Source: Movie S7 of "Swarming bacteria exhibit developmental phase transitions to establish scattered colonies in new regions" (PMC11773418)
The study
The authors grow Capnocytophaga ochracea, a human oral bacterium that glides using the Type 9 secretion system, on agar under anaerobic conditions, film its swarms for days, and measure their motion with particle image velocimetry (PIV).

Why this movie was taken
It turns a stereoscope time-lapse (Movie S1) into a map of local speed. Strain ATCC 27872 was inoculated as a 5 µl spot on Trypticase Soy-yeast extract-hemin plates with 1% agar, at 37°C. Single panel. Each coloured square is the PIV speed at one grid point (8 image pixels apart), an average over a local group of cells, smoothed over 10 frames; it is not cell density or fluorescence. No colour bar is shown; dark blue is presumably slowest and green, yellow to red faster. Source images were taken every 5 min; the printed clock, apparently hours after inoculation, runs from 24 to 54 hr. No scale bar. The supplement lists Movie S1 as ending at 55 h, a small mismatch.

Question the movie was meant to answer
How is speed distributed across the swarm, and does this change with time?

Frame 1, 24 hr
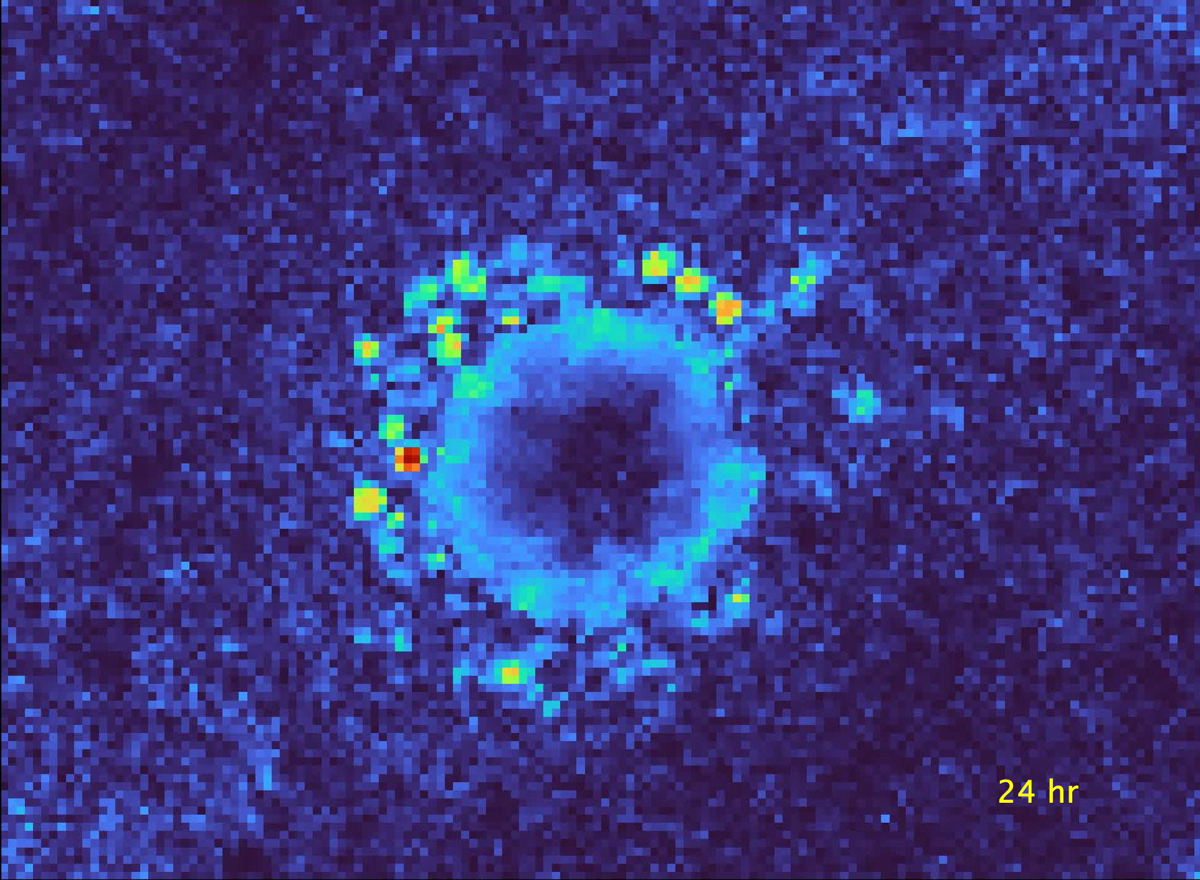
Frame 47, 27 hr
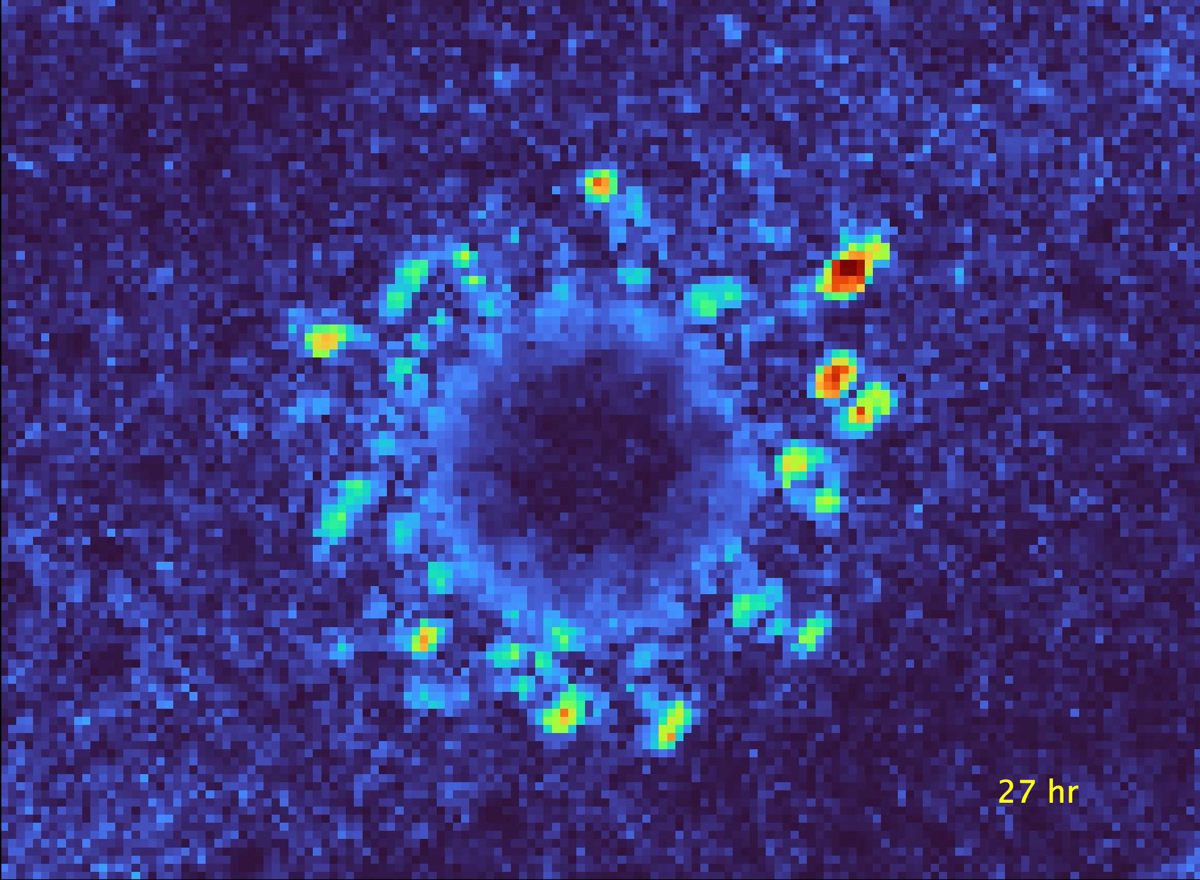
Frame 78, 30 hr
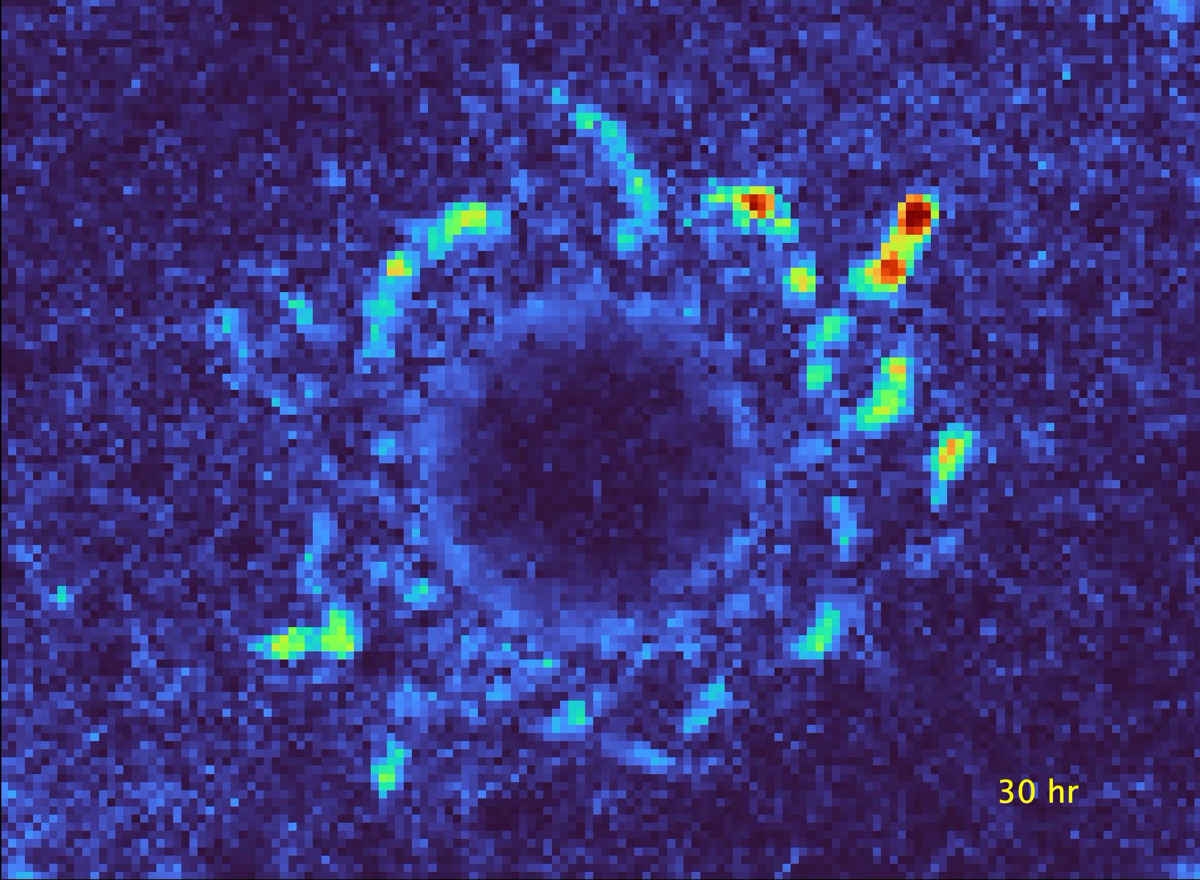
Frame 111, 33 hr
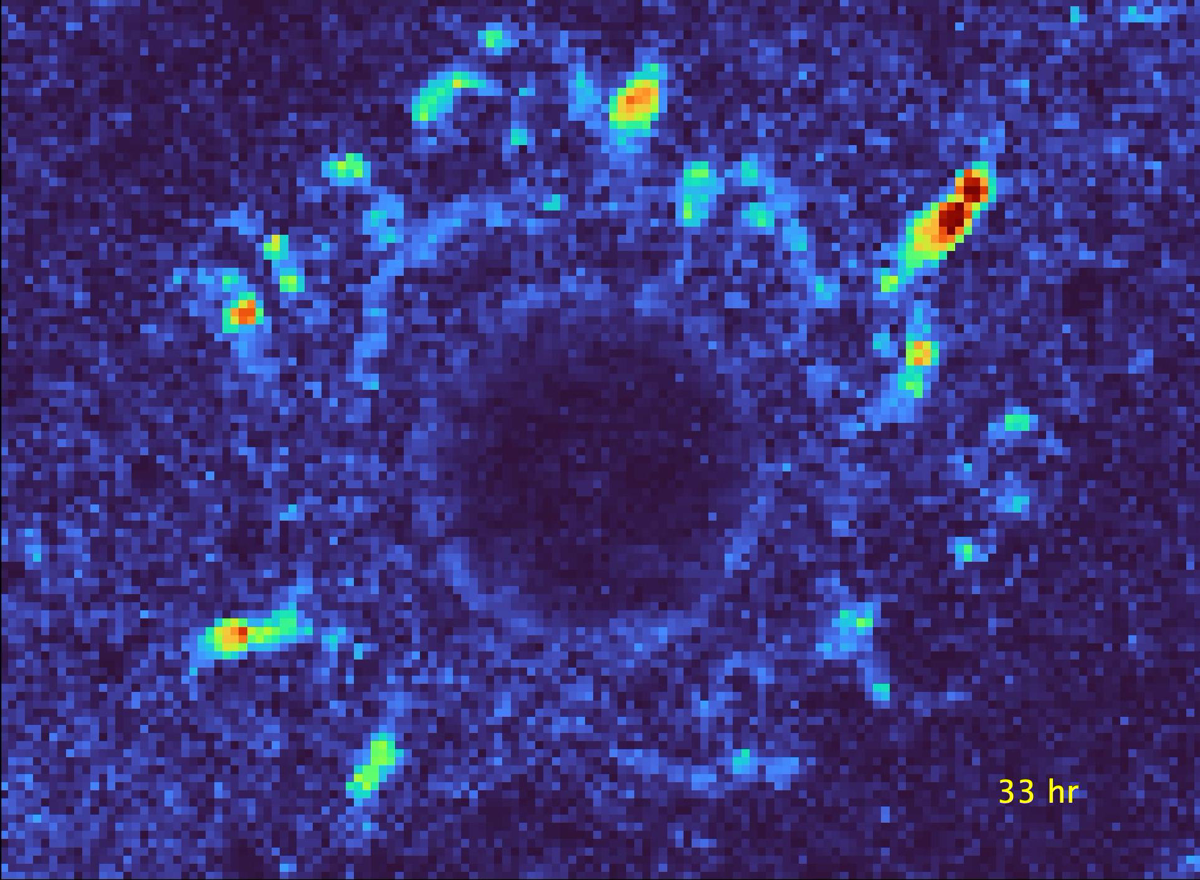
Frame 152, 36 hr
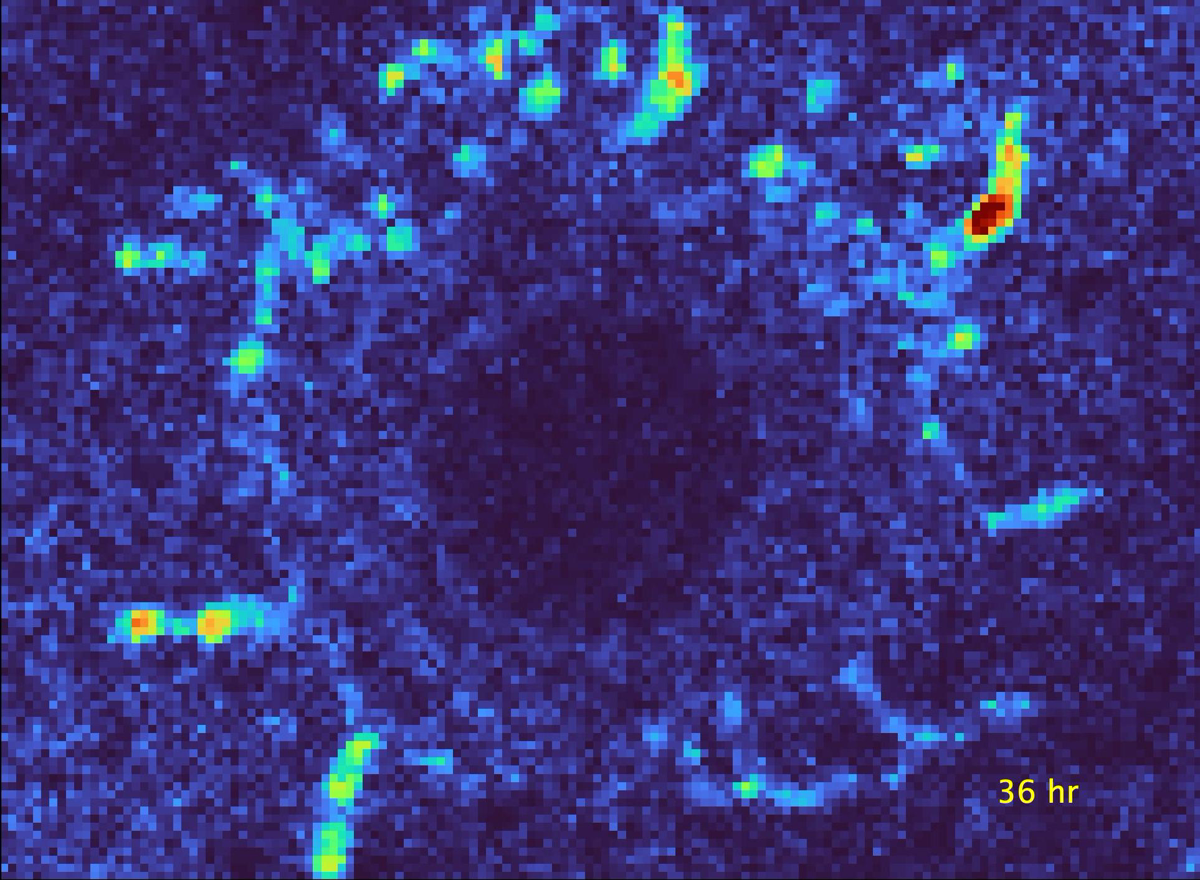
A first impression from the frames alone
A small group stays fast for over three hours yet hardly travels or enlarges. Seen: a faint patch here at 24 hr becomes one of the fastest groups by about 26-27 hr and splits into paired lobes. By eye its centre stays almost in place until about 28 hr, and it does not grow in step with its mapped speed. Over a similar time the neighbouring fast streak shifts clearly outward. Inference: simple widening at these speeds should have made the ring much larger. Some of the motion may therefore be circulation, back-and-forth movement, or cells passing through a fixed ridge. This is in tension with the earlier reading of a purely widening ring. Vortex-like swarming is known in the related C. gingivalis. PIV noise or 10-frame smoothing could also inflate the mismatch.

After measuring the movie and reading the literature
The 'stationary' fast bacterial ring simply widens
A group of gliding mouth bacteria that looked fast yet stuck in place is a ring opening outwards around a nearly fixed centre, at about its mapped speed, as the authors already show.

Capnocytophaga ochracea spreads on soft agar by sending out small groups of gliding cells around the parent spot. In the speed map one group, at about 2-3 o'clock, turns fast within about an hour and seems to sit still for over three hours without growing. The first reader suspected circulation or cells streaming through a fixed ridge.

One limit comes first: images are 5 min apart and no cell is resolved, so motion inside a ridge is untested.

Half of the observation holds. The patch brightens, splits into two lobes, and its centre stays within half a grid cell over frames 10-37. But it enlarges: its mapped area grows more than fourfold, and in raw Movie S1 the spot opens into a ring whose opposite arcs lie 15 px apart at frame 9 and 41 px at frame 49.

The supposed speed excess largely disappears. At about 31 um per px and on the 0-3 um/min bar of Fig 2E (its use in the movie is assumed), this ring widens at about 2.0 um/min per side against mapped values of 1.2-2.3. A neighbour widens at 1.9-2.9 against 1.7-2.0. So growth is close to or above mapped speed in 2 of 2 rings. One measurement goes the other way: the first ring's south-east arc moves only about 1.1 um/min early on, where the map reads 1.2-1.9.

Arrows in Movie S4 diverge from the centre. My own velocimetry gives positive divergence in 26 of 29 epochs over four rings in two swarms; the three exceptions, all late in one ring, are within the agar control range. Rotation is counterclockwise in 7 of 7 epochs for the first ring, at about half the divergence, but near the control level in swarm 2's rings, and uneven arcs may bias it.

Why did it look static? Opposite arcs cancel in the centroid. A synthetic ring of 7 px radius, read with a window of similar size, already fills 27 map cells, so early growth is partly hidden. That simplified test makes blur plausible, not proven.

The paper has this already. Fig 3A matches these two rings, with a diverging quiver plot, and the text says the groups expand outward in all directions while rotating. Fig 4 and Fig S7 count more diverging than converging and more counterclockwise than clockwise motion in swarms 1 and 2; the S8 caption reports a slight converging bias in swarm 3. C. gingivalis also swarms in circles that beget circles. The finding is ordinary and already reported.

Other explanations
(1) Pure circulation, or cells passing through a fixed ridge, instead of widening (about 0.02): against it, the raw ridges travel in 4 of 4 rings and growth is close to mapped speed in 2 of 2. (2) Widening plus weak counterclockwise rotation (about 0.6, compatible with the best explanation). The fitted rotation is counterclockwise in 7 of 7 epochs for ring A (-0.004 to -0.013 rad/frame; synthetic non-rotating ring +0.002 to +0.003), 5 of 6 for B, 6 of 8 for C and 8 of 8 for D. But many values in C and D lie within or near the S2 agar control range (-0.0024 to +0.0008), so only ring A is clear, and uneven arcs could bias it. (3) PIV noise or smoothing inflating speed (about 0.05): my PIV on bare S1 agar gives 0.02-0.04 px/frame against 0.18-0.42 on rings; the early SE side of ring A is the only place the map seems high. (4) Hidden fast circulation along the arcs: untestable at 5-min sampling.

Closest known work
PMC11773418 (source; opened): same rings, radial expansion plus counterclockwise rotation. Left as new: only the diameter-against-speed balance for 2 rings, a consistency check. PMC10434198 (opened around search words): C. gingivalis swarms in circles, with new circles propagating from the edge of the first, vortexing at about 20 um/min; other species, faster. Nakane et al. 2021 on vortices in gliding Flavobacteria is cited there; the id PMC8223929 was not in the collection, so known by title only.

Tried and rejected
Circle fit in S1 failed, stuck at its 4 px lower bound on broken arcs; axis kymographs used instead. Radial/tangential split about a hand-set centre gave a mean tangential term of -0.02 to -0.17 px/frame in ring A, near the radial term in early frames; it depends on the centre, so I used a fit with translation, divergence and rotation plus a synthetic test. Polar kymographs were read only by eye and gave no clean rotation. Extra axes of ring A before frame 29, and ring D W-E, locked onto other features and are not used. A rough 25 um/px scale was replaced by about 31 after cropping. The NW window at frames 51-61 (4.7 um/min) is unreliable as that arc breaks up.

